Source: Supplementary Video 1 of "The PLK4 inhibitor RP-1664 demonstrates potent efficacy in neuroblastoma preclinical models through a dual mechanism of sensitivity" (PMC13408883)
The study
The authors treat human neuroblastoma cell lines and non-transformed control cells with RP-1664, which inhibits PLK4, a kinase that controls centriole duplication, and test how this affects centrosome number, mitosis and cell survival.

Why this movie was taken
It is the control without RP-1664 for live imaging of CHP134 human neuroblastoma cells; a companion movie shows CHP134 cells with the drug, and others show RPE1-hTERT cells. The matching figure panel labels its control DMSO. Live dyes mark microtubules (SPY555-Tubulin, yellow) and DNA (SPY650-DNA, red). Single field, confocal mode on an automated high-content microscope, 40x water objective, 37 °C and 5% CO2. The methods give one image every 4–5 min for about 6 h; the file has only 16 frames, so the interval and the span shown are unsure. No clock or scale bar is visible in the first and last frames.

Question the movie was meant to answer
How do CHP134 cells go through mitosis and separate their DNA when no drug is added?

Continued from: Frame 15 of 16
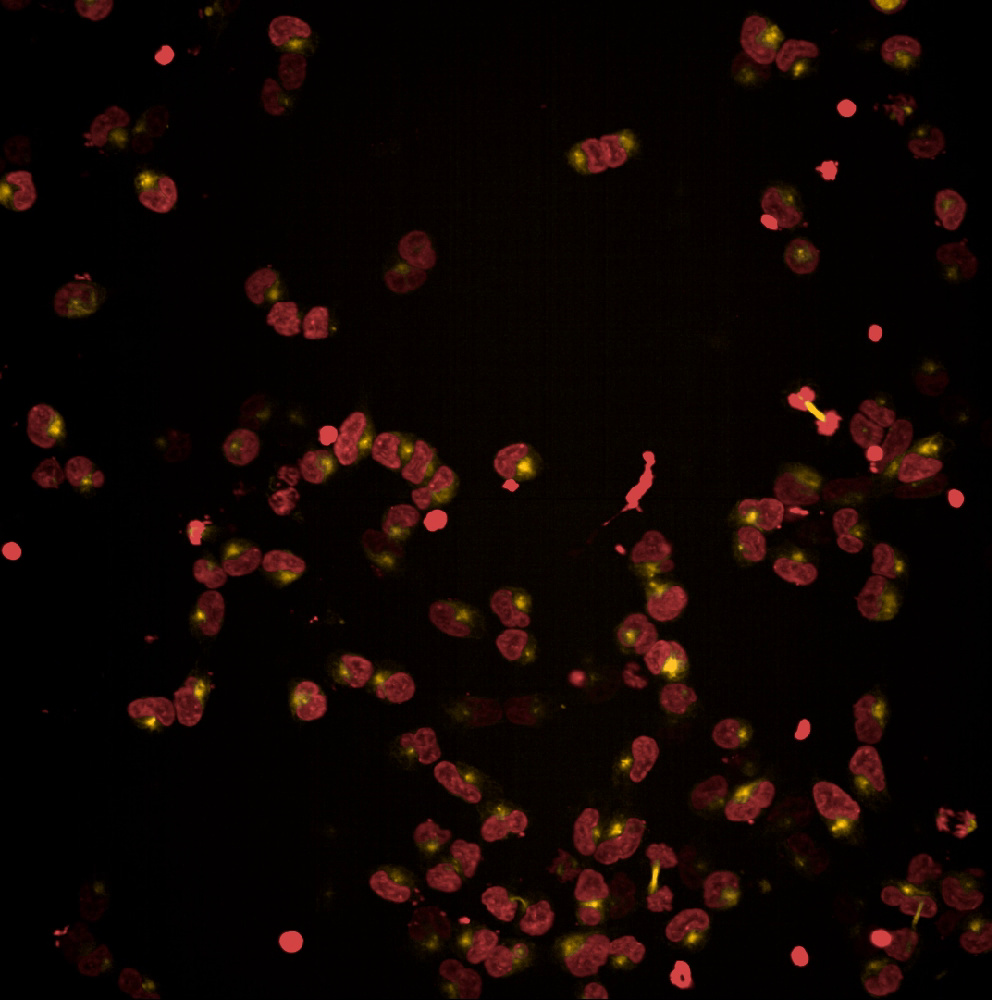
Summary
PLK4 normally licenses each centriole to duplicate once per cycle, giving a cell two centrosomes to organise its spindle poles. In these untreated CHP134 cells, mitotic entry is unsynchronised and continues throughout. The cell with an aligned plate in frame 1 separates its chromosomes by frame 2, and a cell with an irregular, tilted spindle follows in frame 4. The upper cell goes from prophase in frame 1 through prometaphase, a two-sided spindle (frame 5) and a compact plate to full separation in frame 8. Three more cells are in prophase by frame 7 and form rosettes around microtubules in frame 8. Two of these separate their chromosomes in frames 13 and 14; the third probably does so out of plane. After separation, central spindle microtubules narrow into bundles while chromatin rounds into nuclei. At 4–5 min per frame, the upper cell takes about 28–35 min from visible prophase to separated sets. Spreading the frames evenly over 6 h would make that nearly 3 h, implausibly slow for an untreated division, so the file probably shows about 1 h. The last frame repeats frame 15.

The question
Without drug, CHP134 cells usually build two-sided spindles, gather their chromosomes and split them into two sets. I followed five such separations (frames 1–2, 3–4, 6–8, 12–13 and 12–14), with no chromosome-sized lagging mass. From the first rosette to the first gap or separation took four or five frames in three cells, about 16–25 min at the stated interval. The upper cell shows the fullest course. Paired tubulin foci beside condensing nuclei (right-hand cell, frame 7; edge cell, frames 8–9; upper-right cell, frames 13–14) fit two centrosomes parting.

The movie answers the question clearly for the basic route, but only partly for accuracy and timing. Centrioles are unlabelled, so normal centrosome number is inferred. One early prophase cell was lost from view after forming chromosomes around a single focus, and several dim or late cells are unfinished. A single confocal plane hides sets and bridges that tilt away, and any drug effect needs the companion movie.

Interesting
1. Microtubule bridges outlast nuclear rebuilding. One pair with rounded nuclei stays linked from frame 1 to frame 13, at least 48–60 min at the stated interval, then loses its link in frame 14 with both nuclei in focus. Another bridge vanishes in frame 10 and returns by frame 13, so loss from view alone is not abscission. I am confident of the persistence, less so that the frame 14 loss is membrane scission. Labelled CEP55 or CHMP4B with a membrane marker would tell.

2. Tiny DNA specks accompany some divisions. In the upper cell they stay outside the spindle in frames 3–7 and lie beside the midzone in frames 8–10; the left cell had beads on its nucleus before its envelope broke down. They may be micronuclear DNA, acentric fragments or debris. In other neuroblastoma lines, MYCN double minutes ride at the plate's edge and fewer than 10% detach (PMC2518122); whether CHP134 carries any is not shown here. Confidence in an origin is low. MYCN FISH with centromere and lamin staining would separate these.

3. Many interphase nuclei are notched beside the tubulin patch (frames 1, 11, 15). Centrosomal microtubules or motors may press on a soft nucleus. The association looks fairly consistent, but causation is a guess. Pericentrin and lamin staining, with nocodazole or dynein inhibition, would test it.

